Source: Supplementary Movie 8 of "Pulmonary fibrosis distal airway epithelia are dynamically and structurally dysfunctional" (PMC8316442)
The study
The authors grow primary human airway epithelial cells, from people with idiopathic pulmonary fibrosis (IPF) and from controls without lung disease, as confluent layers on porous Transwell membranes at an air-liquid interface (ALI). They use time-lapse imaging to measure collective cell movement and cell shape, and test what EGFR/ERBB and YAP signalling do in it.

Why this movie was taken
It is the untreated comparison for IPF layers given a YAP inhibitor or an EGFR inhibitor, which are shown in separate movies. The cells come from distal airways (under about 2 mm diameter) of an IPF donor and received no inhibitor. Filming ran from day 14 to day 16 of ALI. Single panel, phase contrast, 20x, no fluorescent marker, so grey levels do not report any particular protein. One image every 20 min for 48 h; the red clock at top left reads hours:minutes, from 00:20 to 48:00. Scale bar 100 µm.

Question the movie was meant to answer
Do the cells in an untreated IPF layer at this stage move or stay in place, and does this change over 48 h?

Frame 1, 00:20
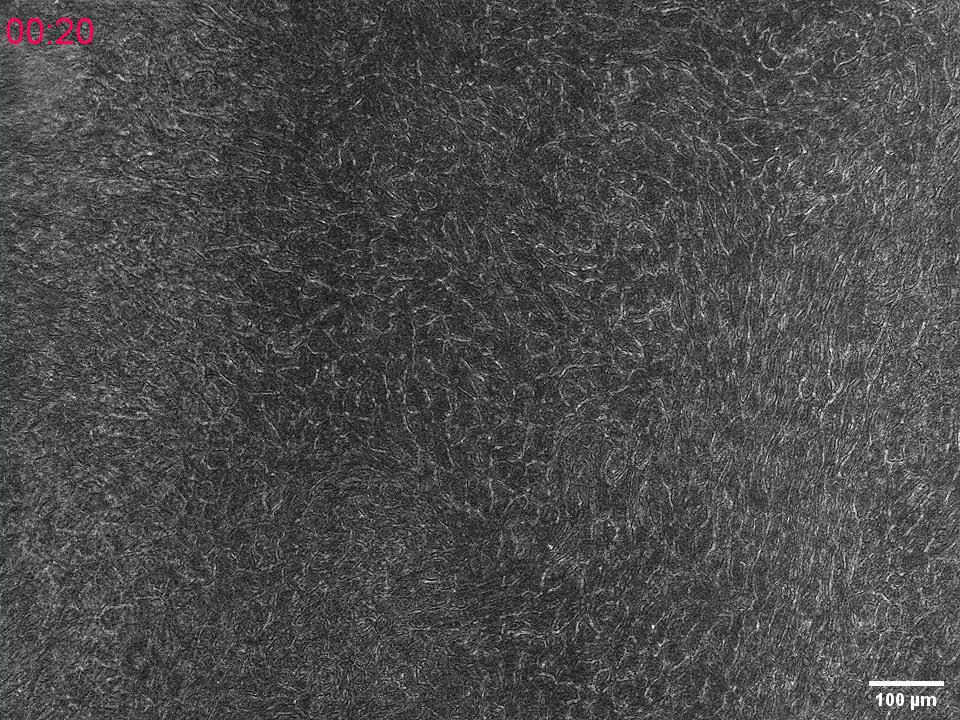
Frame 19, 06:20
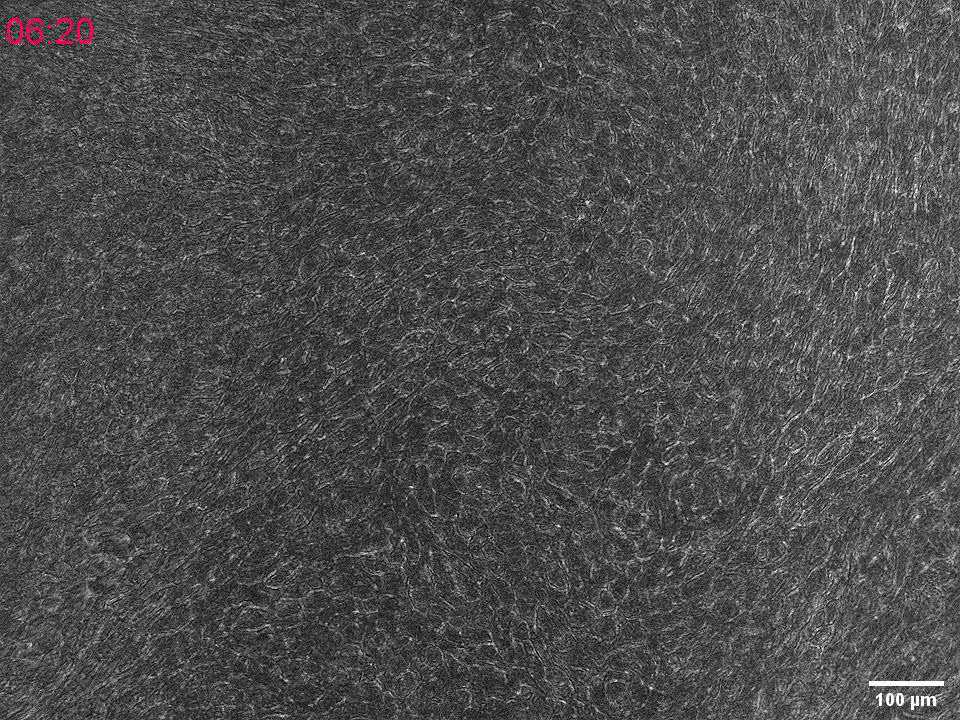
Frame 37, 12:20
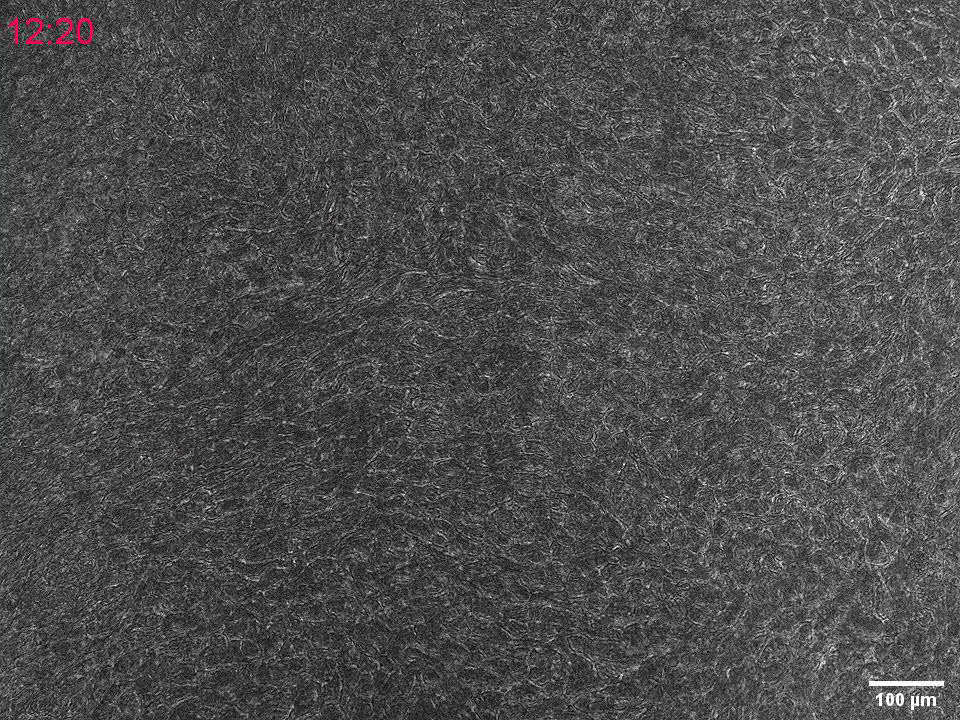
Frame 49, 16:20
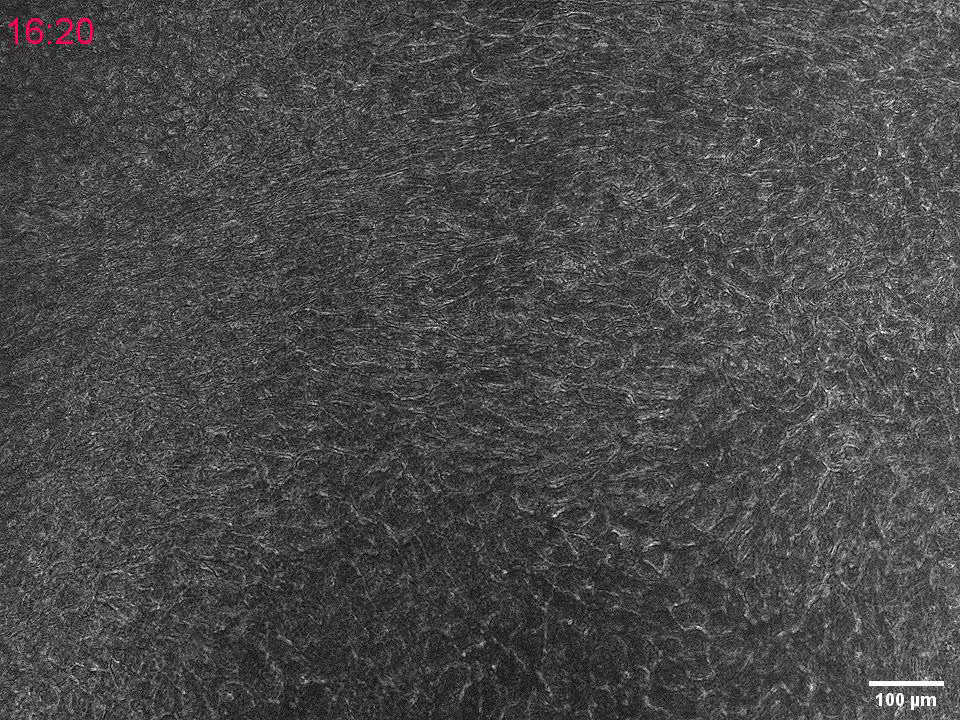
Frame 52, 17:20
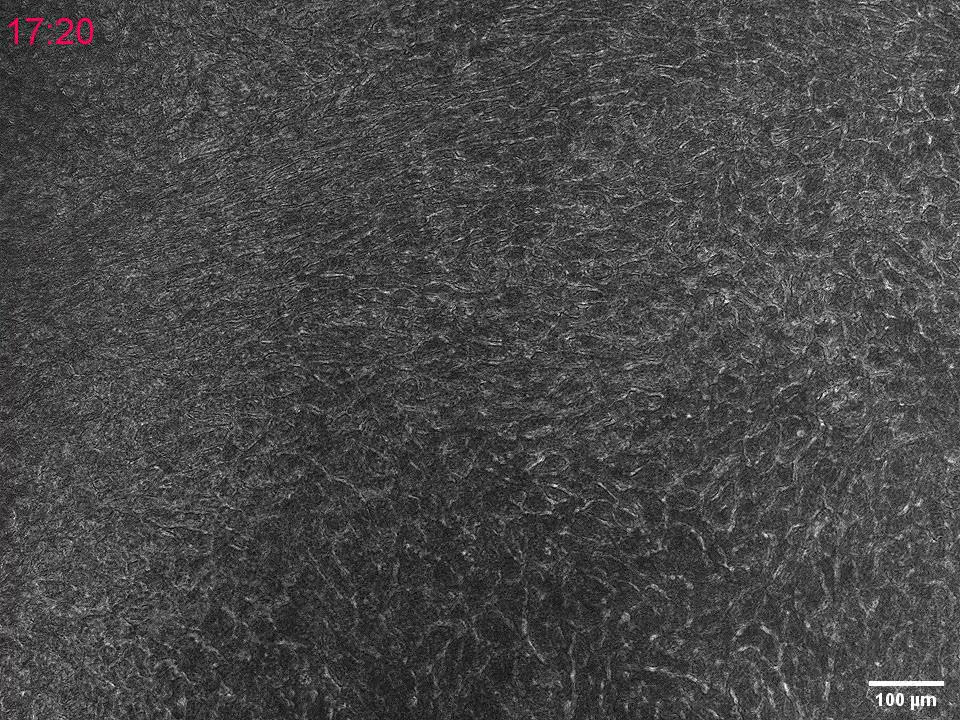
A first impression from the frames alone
Cell long axes follow recent stretch of the tissue, not its direction of travel. Seen: bands of long cells lie across their travel near 16:20 and 36:40-38:00, but more nearly along it at other times. The notes found that axes match the stretching direction over the preceding 3-4 h. Inference: elongation, often used as a sign of unjamming, may act here as a fading strain record. The 3-4 h memory would then estimate how quickly junctions and neighbour exchange relax shape. This matters because elongated shape and migration could share a cause without elongated cells being the ones that drive the flow.

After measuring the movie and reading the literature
Airway cell axes record hours of tissue stretch
In three filmed moving layers of human airway cells, the direction of cell elongation followed how the surrounding tissue had been stretched over past hours better than the direction of travel, and in the untreated diseased layer this record faded more slowly than the 3-4 hours first suggested.

First, the limits. Cells were not segmented, neighbours were not tracked, and each condition is one field, so why the record persists is untested.

The untreated IPF layer streams throughout, slowing from about 17.6 to 9.5 pixels per frame. The claim that cells do not simply point where they travel holds: texture lies across travel around 12-17 h and 35-39 h, along it around 20-33 h, and averages to almost no relation.

The axes follow deformation instead. I traced each patch back along its path, rotated earlier strain into the present, and kept only patches in view for the whole 8 h, so newly arriving tissue cannot explain the result. Alignment is 0.42 with current strain rate, 0.68 with strain about 3 h ago, 0.04 with strain 3 h ahead, and 0.81 with stretch accumulated over 8 h. Past stretch beats travel in 3 of 4 eight-hour periods and ties in one; the first is weak at 0.46. Field-wide trends inflate these numbers: mirror null 0.70, and 0.50 once frame means are removed. The stricter test is local change: with frame means removed, 4-h changes in axis correlate 0.64 with 4-h strain, nulls -0.17 to 0.09. The axis adds little to predicting future strain. Both proposed refutations fail.

The interpretation needs correcting. The 3 h lag is not a 3-4 h memory. Simulated on the measured flow, a 3.5 h relaxation peaks at 1.8 h; the observed 2.8 h (CI 2.5-3.5) fits 10 h or longer. Regression gives 20-23 h with an offset (CI 14-48 h) and 27-58 h without, depending on window, so only 'much longer than 4 h' is secure. Response per unit strain is at or above the top of the passive range.

The same relation appears in 2 of 2 other moving movies, control layers given AREG or XMU, with slower or undetectable relaxation, and not in 2 of 2 still layers, which have little strain to record. So it is not confined to IPF in these movies.

Slow relaxation could mean few shape-relaxing neighbour exchanges. Against that, texture in moving tissue loses identity within about 4 h, faster than in still layers; exchange with maintained alignment, or tracking loss, remains possible.

The paper measures speed and, in separately stained cells, shape index and aspect ratio. I found no orientation or strain analysis in the text, Figs 1 and 3 or supplementary legends; supplementary figure pages were not viewed. Aligned airway packs are known, and shape following shear is a known principle. What may be new is how long stretch lasts in a layer called fluid.

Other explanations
(a) Fading strain record with 3-4 h relaxation (first reader): about 10%. For: lag near 3 h. Against: simulation and regression.
(b) Neighbours exchange but alignment is kept by cell-cell nematic alignment or stress fibres: about 30% as a contributor. For: texture identity is lost quickly in moving tissue (warped correlation 0.54 at 20 min, 0.28 at 4 h, null 0.24) while still layers keep it (0.49 and 0.62 at 4 h, null 0.22; a check, no mean subtraction, so not matched); response at or above affine. Tracking or focal change could also cause the loss.
(c) Cell axes drive the flow: about 7%. For: weak positive coefficient. Against: adding the axis barely improves prediction of future strain (R2 0.742 to 0.743 at 1 h; 0.277 to 0.294 at 4 h).
(d) Cells align with travel: rejected as a general rule (overall 0.06), although in 24-32 h travel does as well as stretch (0.74 each).
(e) Illumination, camera pattern or PIV bias: under 5%. Fixed pattern subtracted; removing position means leaves 0.70; the effect is time-asymmetric and absent in still movies.

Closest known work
Nearest opened: PMC7542457 (passages). Human bronchial ALI layers after compression; cells elongate and form orientational packs and, separately, migratory packs; elastic collective modes appear in its model. Same: tissue type, elongation with migration. Different: in the passages read, shape orientation (fixed cells) and trajectory orientation are clustered separately, with no strain history or relaxation time. Left as new: pairing axis with strain history in live moving airway layers, and a slow relaxation.
Abstract openings only: PMC7850623 (epithelial colonies elongate mainly through cell elongation), PMC11459176 (simulated nematic order of cell deformation driven by shear-aligning flow, the same principle), PMC11059169 (stress misaligned with cell axis), PMC10151827 (airway basal cells elongate in unjamming).
From memory, not found or opened: MDCK monolayers flowing round an obstacle described as a Maxwell liquid with shape relaxation of hours or less. A lead only; if right, the principle is known and only the longer time differs.

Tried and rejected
First PIV calibration returned zeros because the test sequence was too short for temporal averaging; repeated correctly in a check. A robustness run gave no output and was rerun shorter. Raw state correlations were not used as main evidence because of high nulls. Exponential-kernel fits on the 8-h window are flat above about 8 h, so rate regression was used. Coarser texture scale agreed: 8-h alignment 0.78, travel 0.03, peak 2.8 h. Patch correlations could not establish neighbour retention. Slopes fitted in still layers (CTRL 0.49-1.06, correlation about 0.1; VERT no consistent sign) are uninformative. First and last 8 h were excluded from strain-history tests.

